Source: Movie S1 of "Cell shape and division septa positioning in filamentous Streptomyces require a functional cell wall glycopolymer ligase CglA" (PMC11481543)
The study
The authors delete or truncate cglA, a gene for an LCP-LytR_C domain protein, in the filamentous bacterium Streptomyces venezuelae, and examine growth, development, cell wall material and the localization of the cell division protein FtsZ.

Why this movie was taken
It is the wild-type reference for a matching movie of a cglA mutant. Wild-type S. venezuelae carries an integrated plasmid (pNT101) expressing FtsZ fused to the yellow fluorescent protein YPet from the native ftsZ promoter. Yellow is taken to be FtsZ-YPet; the grey image is the transmitted-light view of the hyphae (exact mode not stated). Single panel. Spores were loaded into a microfluidic plate at 30°C and perfused with rich medium (MYM) for 4 h, then with spent medium. One image every 15 min at 100× magnification; the printed clock runs from 03:00 h to 28:30 h (its zero point is not stated). Scale bar 10 µm. The paper does not name the dark repeated shapes or the large block in the background.

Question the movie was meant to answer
Where is FtsZ-YPet in wild-type hyphae, and does its pattern change over time?

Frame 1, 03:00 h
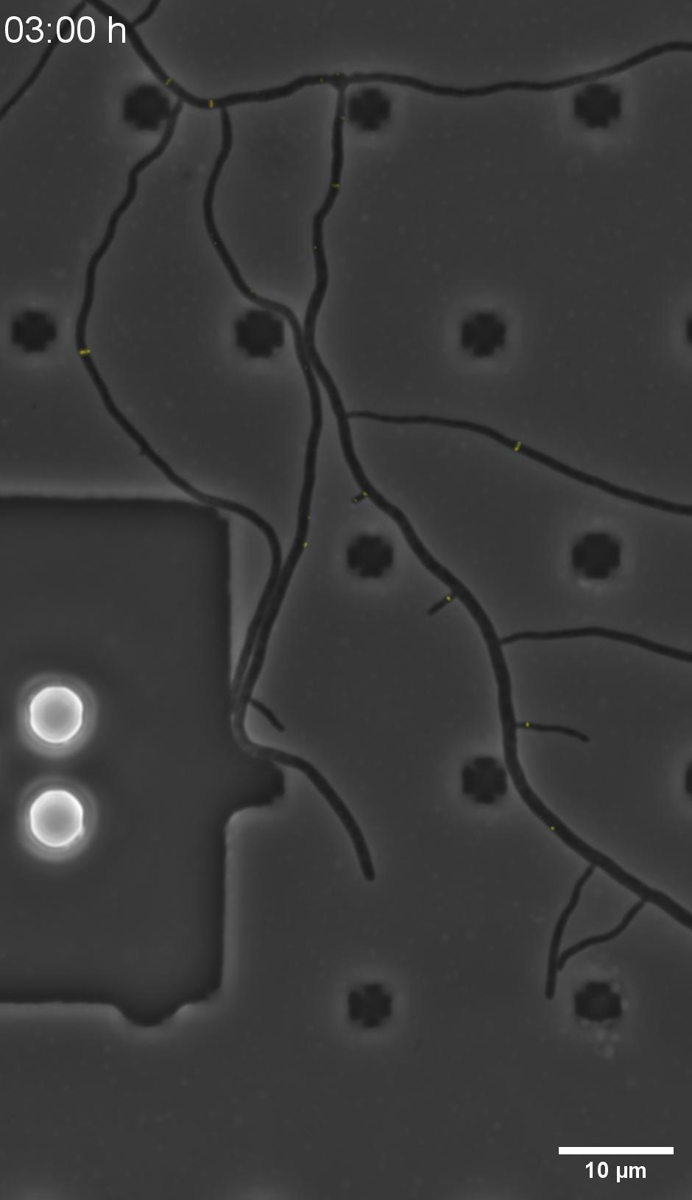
The hyphae are in vegetative growth, extending and branching while dividing only rarely. In Streptomyces, each hypha is a long multigenomic compartment that inserts new wall at its tip, where DivIVA organizes growth, and starts side branches at new DivIVA foci. FtsZ polymerizes into a ring beneath the membrane and recruits the division machinery. In vegetative hyphae it builds occasional cross-walls that partition the filament without separating the cells. During sporulation, developmental regulators raise ftsZ expression, and ladders of regularly spaced rings turn a hypha into a chain of spores.

Because FtsZ-YPet is expressed from the native ftsZ promoter, it can report both changes in FtsZ level and where rings form. The movie tests whether wild-type hyphae make this switch as rich medium gives way to spent medium, providing the reference for the cglA mutant.

Here FtsZ-YPet forms scattered narrow bands or spots, often tens of micrometres apart, with no ladder. Those spanning a hypha are probably cross-wall rings, though one image cannot show whether they are constricting or will persist. Several short side branches carry signal near their base, perhaps where a septum will separate branch from parent. The visible free tips lack obvious signal, consistent with tip extension not relying on FtsZ.

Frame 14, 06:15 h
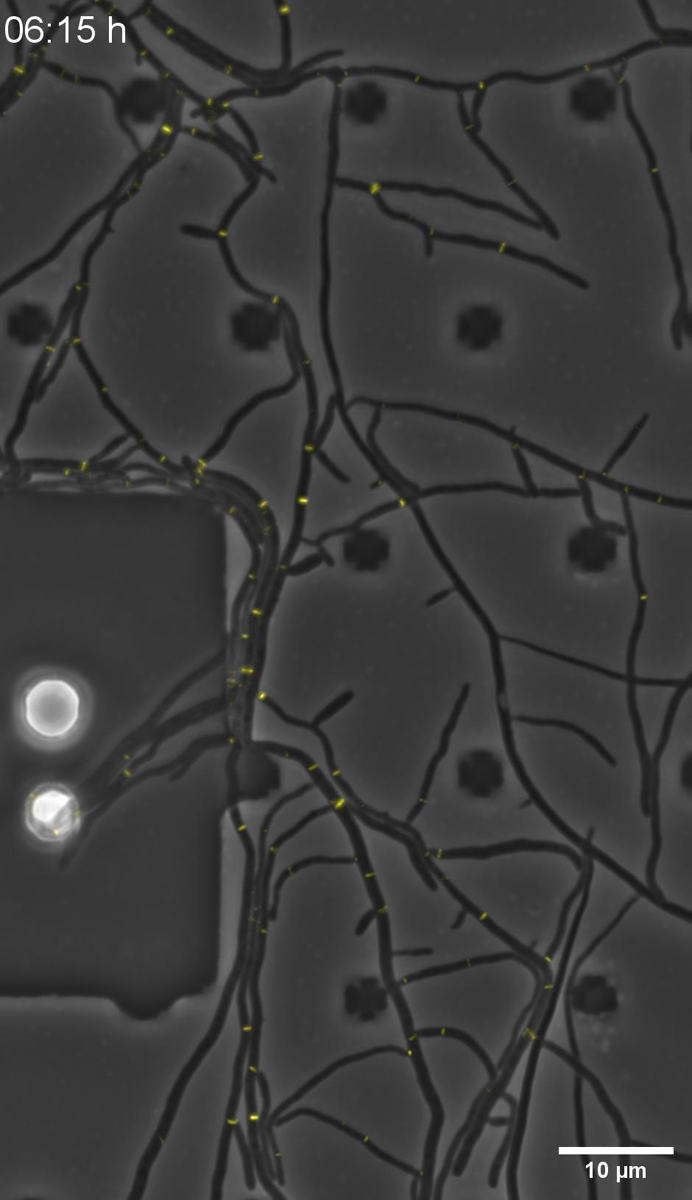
The wild-type hyphae are still vegetative, turning a few long filaments into a branched mycelium while placing more cross-walls. The most visible free tip extended about 20 µm in the first half hour, and side branches then multiplied along most hyphae, adding new sites of tip growth.

FtsZ-YPet bands are now far more numerous, and some are brighter, especially after about 05:15 h. Much of the rise accompanies added hyphal length, though FtsZ levels may also be climbing. The bands remain irregular; close ones in the bundle beside the block belong partly to neighbouring hyphae, so they are not a sporulation ladder. Individual bands come and go, as expected if a ring assembles, guides one cross-wall and disassembles, although some could be aborted.

One compartment drops out. Between 03:45 and 04:00 h the long older hypha narrows by about a fifth, from roughly 1.05 to 0.85 µm, loses nearly all its FtsZ bands and shows a pale gap inside, while most neighbours keep their width. Its short side branches do not extend again. It has probably lost turgor, perhaps by dying, which fits the silence of FtsZ better than a single finished septum.

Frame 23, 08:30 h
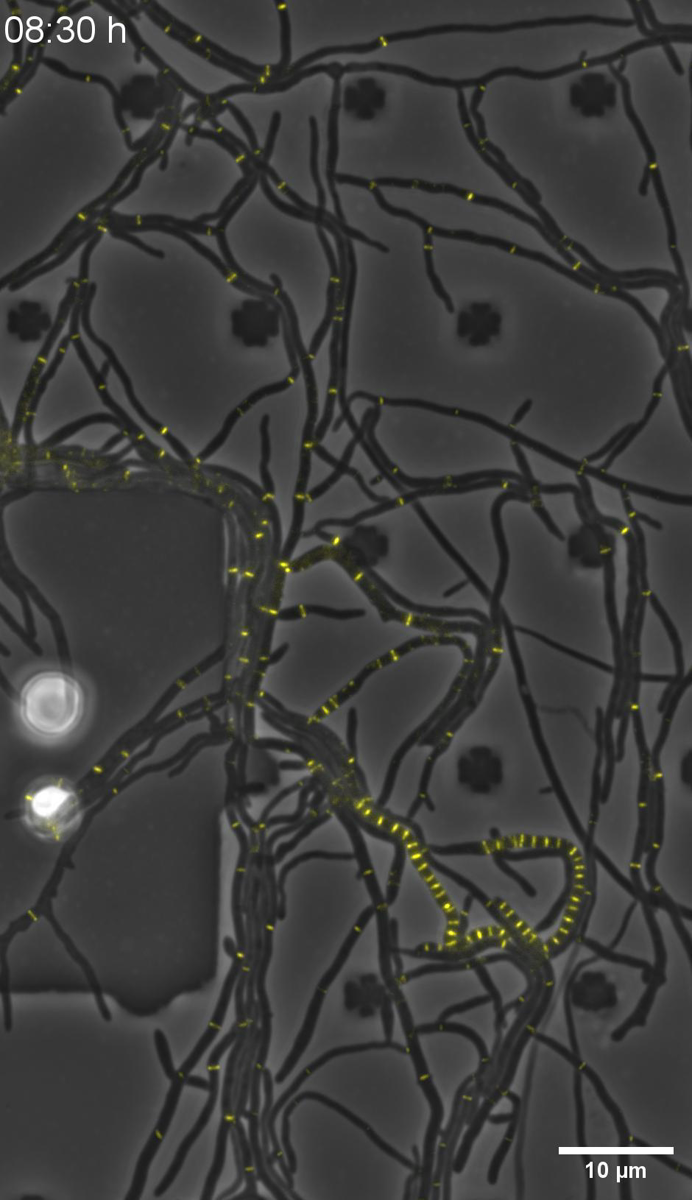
The first hyphae have switched from vegetative growth to sporulation. In a few connected or tightly bundled filaments beside the block, FtsZ-YPet goes from a few cross-wall bands at 07:00 h to faint, close-set bands by 07:30-07:45 h. By 08:30 h these have sharpened into bright ladders with rungs roughly 1.1 µm apart. The rungs brighten nearly together along each filament, so the whole compartment appears to commit at once. In Streptomyces, WhiA directly activates ftsZ [PMC3781837], WhiB co-controls the same regulon [PMC4850268], and SsgB recruits FtsZ [PMC4852450]; probably all act here.

One ladder stops abruptly partway along its hypha. Weak bands also form beyond that point at 07:45-08:00 h but are gone by 08:30 h, so FtsZ there was withdrawn, perhaps because a cross-wall cut that stretch off from the committed compartment. Hyphae just above now carry finer, uneven signal, probably an earlier stage of ring assembly.

Most neighbours keep sparse bands, and some still extend and branch in the same medium, so commitment depends on local cell state too. A side branch of the shrunken older hypha fades between 08:15 and 08:30 h, probably by lysis. Septa and spores are not yet visible.

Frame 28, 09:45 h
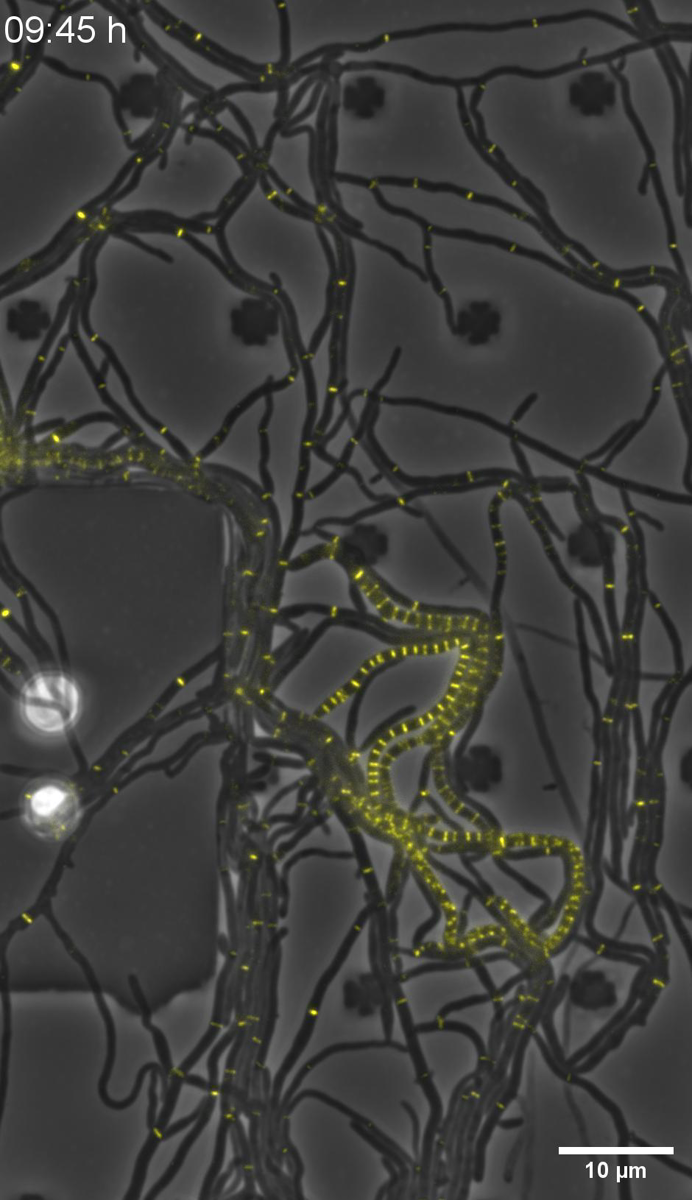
Sporulation is spreading hypha by hypha, and the earlier guess that the fine, uneven signal marked ring assembly holds up. In the hyphae above the first ladders, FtsZ-YPet passes from irregular weak bands at 08:30-08:45 h to recognizable ladders by about 09:15 h and sharp rungs by 09:45 h, so ordering takes roughly an hour. Probably FtsZ accumulates first, then scattered polymers coalesce at regular sites.

The stretch beyond the abruptly ending ladder builds no clear ladder of its own. The rungs that appear beside it from 09:15 h belong to another hypha, whose tip grew in along it around 09:00 h and laddered within about half an hour, so a freshly extended tip region can commit almost at once. Rungs of the earliest diagonal ladder look shorter and more dot-like, perhaps from constriction, although overlapping hyphae blur this.

The shrunken older hypha crossing the region now fades: its dark contents lose more than a third of their contrast between 09:00 and 09:45 h while its neighbours stay dark, probably by lysis and gradual loss of cytoplasm. Elsewhere, vegetative hyphae keep sparse bands and some still extend.

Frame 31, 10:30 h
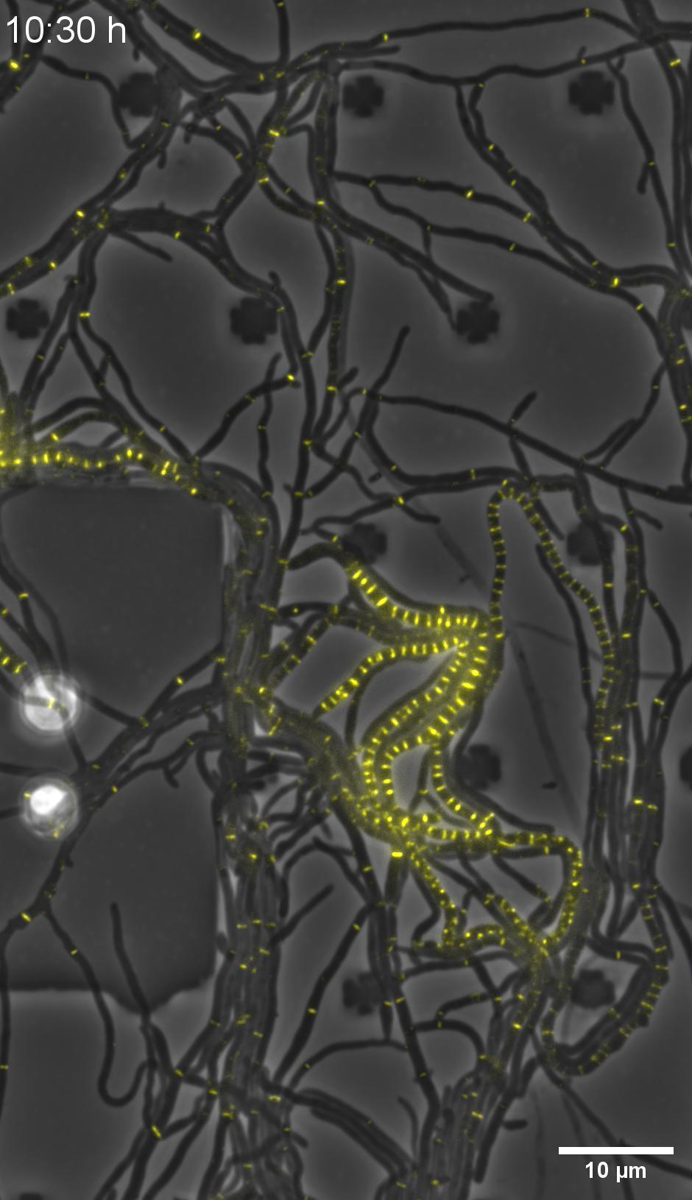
Sporulation is now running as staggered waves: the older ladders mature while new compartments commit. In the central hyphae, FtsZ-YPet rungs keep roughly the same spacing but become brighter and thicker, so FtsZ probably continues loading onto sites already chosen. The hypha along the block's upper edge goes from diffuse, uneven signal to a clear row of bright rungs by 10:15 h. A long hairpin hypha to the right shows faint but already regular bands from about 10:00 h, which then strengthen along its length, suggesting that spacing can be set before rings are full. A curved hypha farther below follows.

In the earliest, lower ladders, rungs have become compact central dots, which strengthens the case for constriction: the rings probably narrow as the septal wall grows inward. Individual spores are still not resolved.

Outer hyphae keep sparse bands, and several branch tips still advance, so growth and sporulation coexist in the same mycelium.

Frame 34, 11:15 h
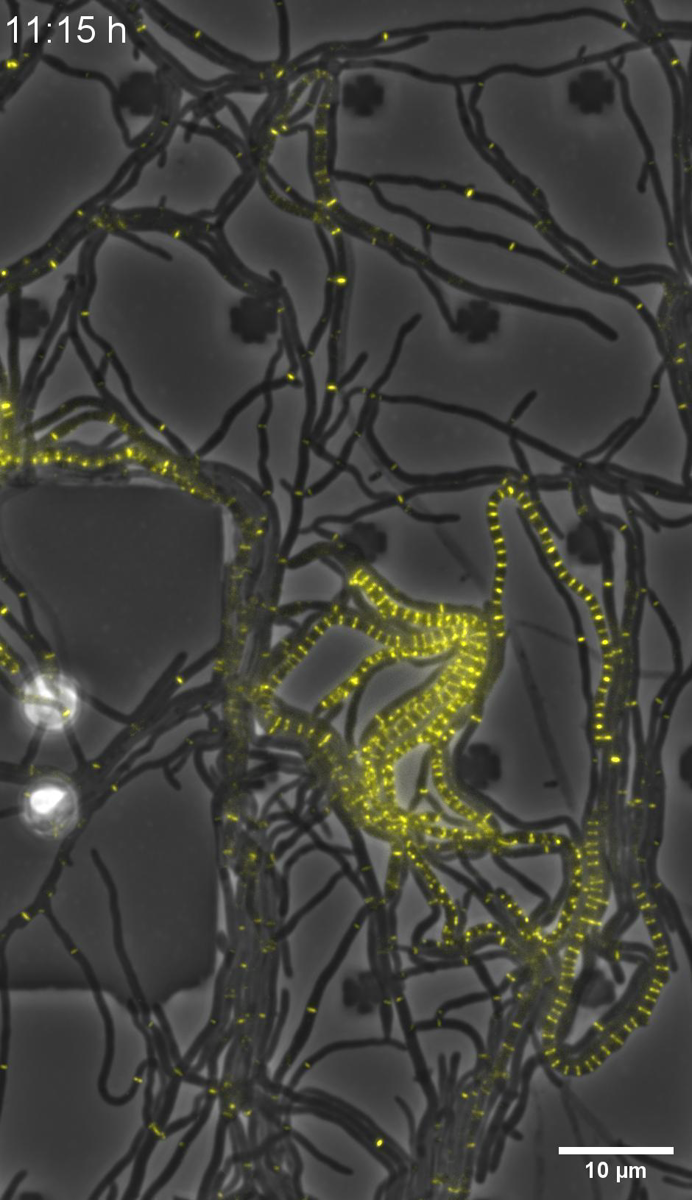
Sporulation keeps recruiting compartments while the older ladders move past their peak. In the central hyphae, the thick FtsZ-YPet rungs of 10:30 h become smaller, dimmer and more uneven by 11:15 h, probably because rings are constricting and beginning to lose FtsZ. Between them, a late-committing hypha fills with fine, sharp rungs from about 11:00 h, so adjacent filaments can be at different stages.

The hairpin and the curved lower hypha finish what began as faint, evenly spaced bands, supporting the idea that spacing is set before rings fill. The hairpin ladder ends abruptly near a lone bright band, perhaps a cross-wall bounding the compartment. The loop left of the central bundle and the lower right bundle also gain ladders.

Well above this cluster, hyphae with sparse bands gain diffuse, then finely banded signal from about 10:45 h, probably another early commitment. Nearby, a free tip advances roughly 11 µm in 45 min, so vigorous apical growth persists.

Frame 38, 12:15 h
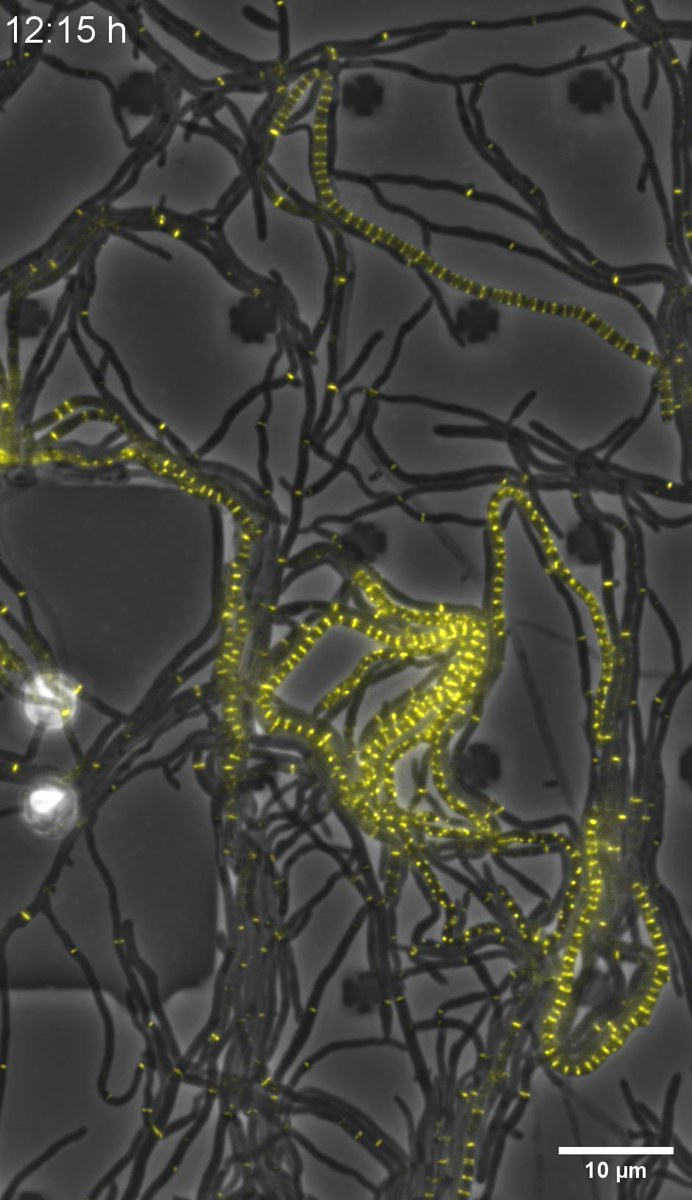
Sporulation has now reached the upper hypha, one that was still growing as it committed. Its tip, the fast-advancing one noted earlier, extends several more micrometres by 11:30-11:45 h while faint FtsZ-YPet bands spread along the hypha behind it. By 12:15 h a fine, regular ladder runs nearly to the apparent end, inside the right-hand bundle. Commitment and tip extension can therefore overlap briefly within one hypha. Whether the tip then stops is hidden by the bundle.

Along the block's side, diffuse signal resolves into rungs by 12:00 h and brightens, again taking about an hour. In the central bundle, the late hypha's rungs thicken, peak near 11:45-12:00 h, then grow more compact. Older neighbours go further: in the arm inside the loop and the short upper hyphae, rungs give way to granular haze, then scattered dots. FtsZ is probably leaving rings as septation finishes, though overlap could blur rungs too. Hairpin rungs also shrink to dots, while distinct spores remain unresolved.

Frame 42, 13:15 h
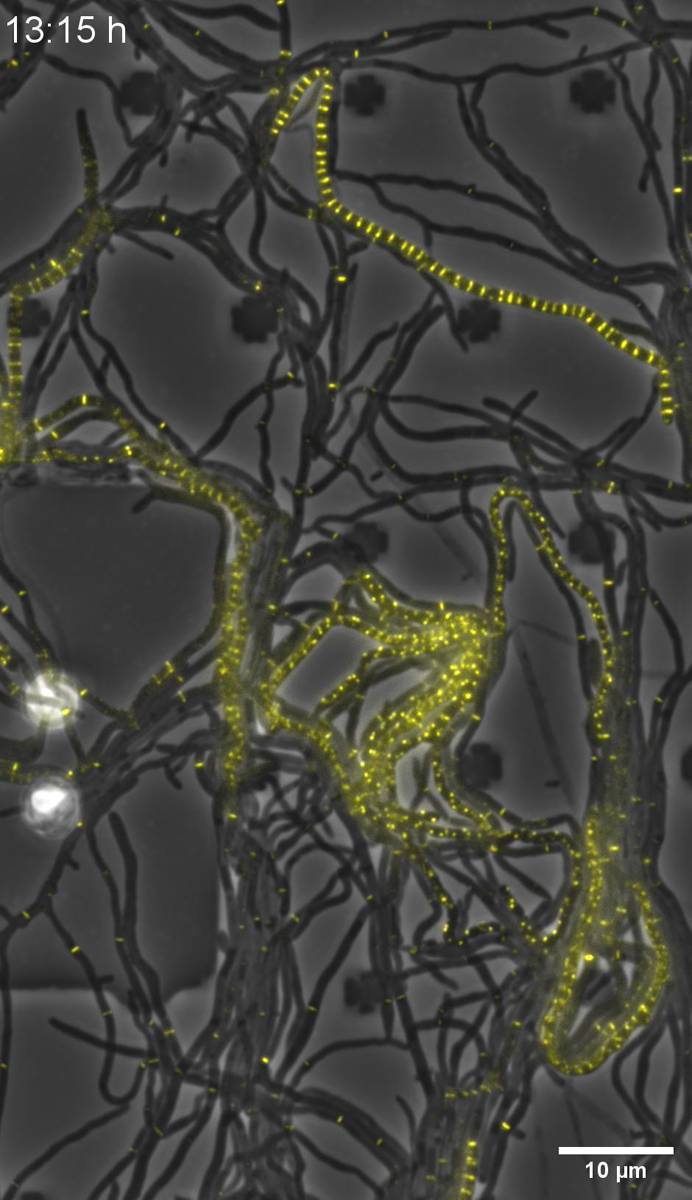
Constriction now dominates the central sporulating hyphae. Broad FtsZ-YPet rungs at 12:15 h shrink to compact dots near each hypha's midline by about 12:45-13:00 h, with the loop slightly later. This centring fits rings closing as septal wall grows inward better than simple loss of FtsZ, which should dim rungs without shortening them. Dots then become smaller and some fade, while haze persists between them, perhaps FtsZ released into the cytoplasm, although overlapping hyphae contribute too. The ladder beside the block follows the same course.

The upper hypha is at the opposite stage: its fine rungs brighten and thicken at fixed positions as the signal between them falls, suggesting recruitment from the cytoplasmic pool. Its ladder's end stays put, so the tip has probably stopped.

At upper left, another hypha commits while its tip advances, exposing roughly 7 µm by 13:15 h with faint bands behind an apex lacking clear signal. Other vegetative tips still extend.

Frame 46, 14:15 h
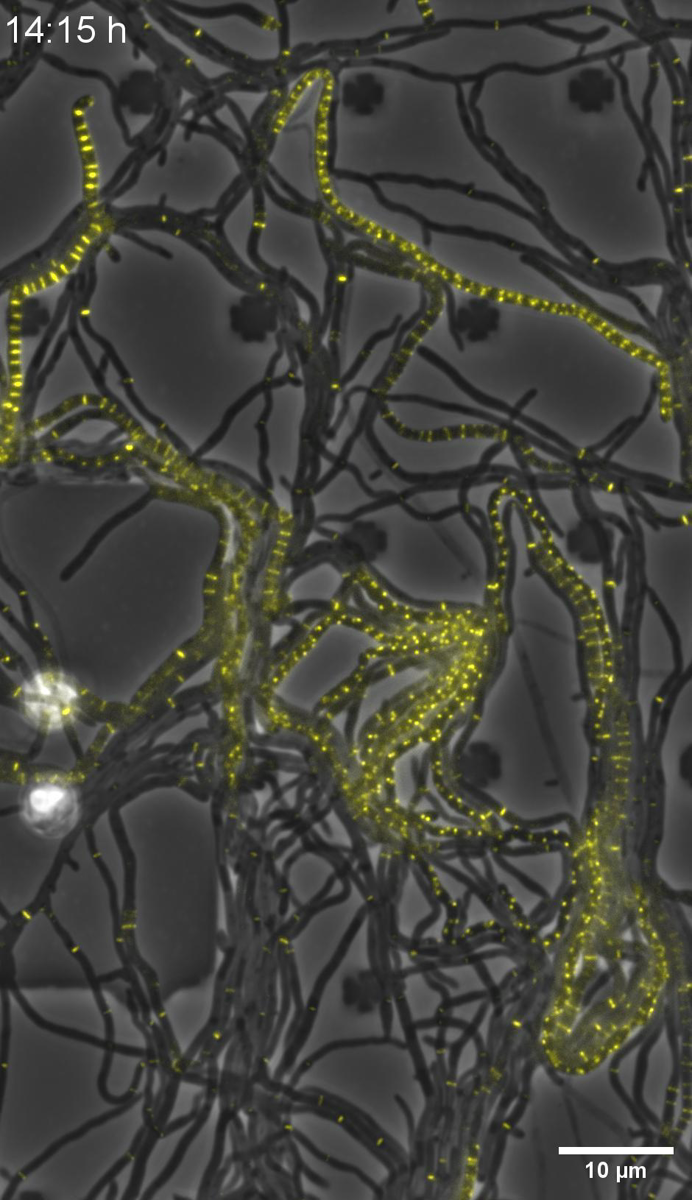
The upper hypha has moved from filling its rings to probably closing them. Its broad FtsZ-YPet rungs stay bright through about 13:30 h, then become compact, midline-centred spots by 14:00-14:15 h at similar spacing. That is about two hours after its fine ladder appeared, close to the central hyphae's timing.

The upper-left hypha adds only about 1 µm, mostly by 13:30 h, as its faint bands become bright, full-width rungs. This fits apical growth ending as sporulation septation takes over, perhaps because wall synthesis shifts to septa.

New compartments still commit: a curved hypha below the upper ladder, another beside the block and neighbours of the hairpin's right arm go from diffuse signal to fine rungs by 14:15 h. Older block-side dots fade, suggesting ring disassembly, while many central dots persist, so the final stage varies between hyphae. Meanwhile, a side branch by the block extends about 9 µm without a ladder, still vegetative.

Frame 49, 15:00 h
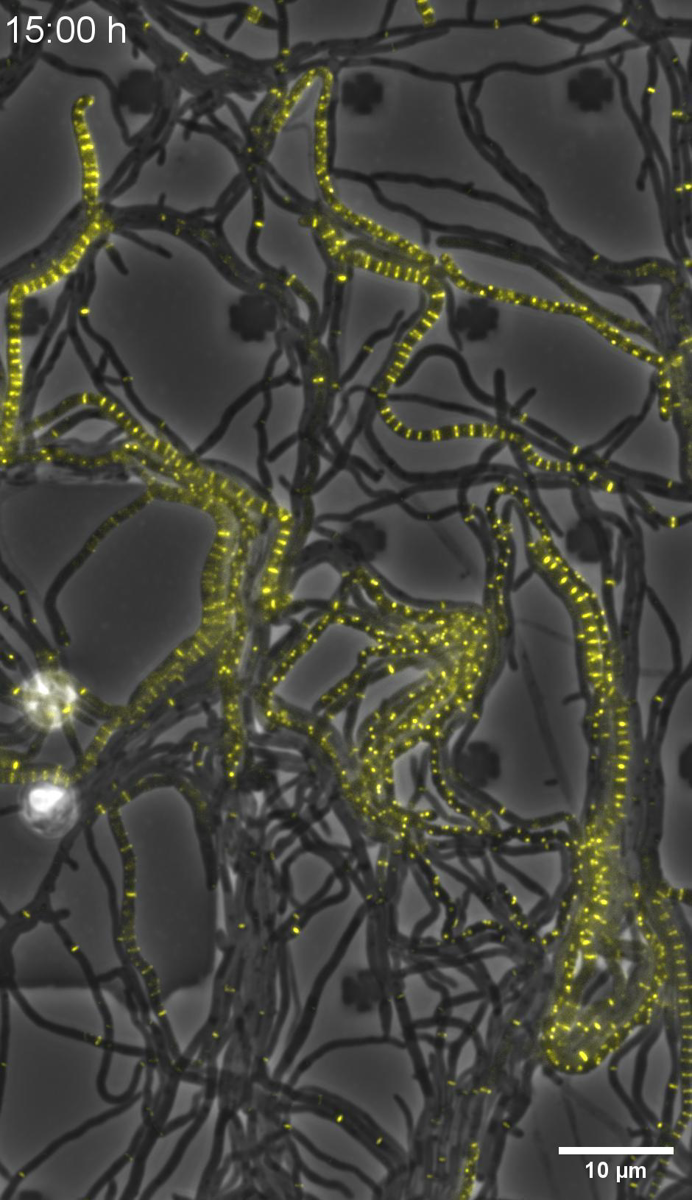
The curved hypha completes its commitment as a unit. Its weak, unequal FtsZ-YPet bands over diffuse signal strengthen slowly until 14:45 h, then become sharp, full-width rungs by 15:00 h along nearly the whole visible hypha, while the signal between them falls. The early bands sit close to the final rung positions, so FtsZ is probably condensing from a cytoplasmic pool onto sites already marked.

The block-side branch described earlier as vegetative is now committing: its tip keeps extending while faint bands appear behind it. A hypha below the block also gains a fine ladder. Rungs in the hairpin's right-arm neighbours thicken, and some begin to look more compact.

In the upper hypha, midline spots become smaller and uneven, consistent with late constriction and ring disassembly. The hairpin's dots shrink too, yet no spores are clearly separated. Beside the curved hypha, unladdered filaments still extend, and a short new branch emerges, so sporulation remains local.

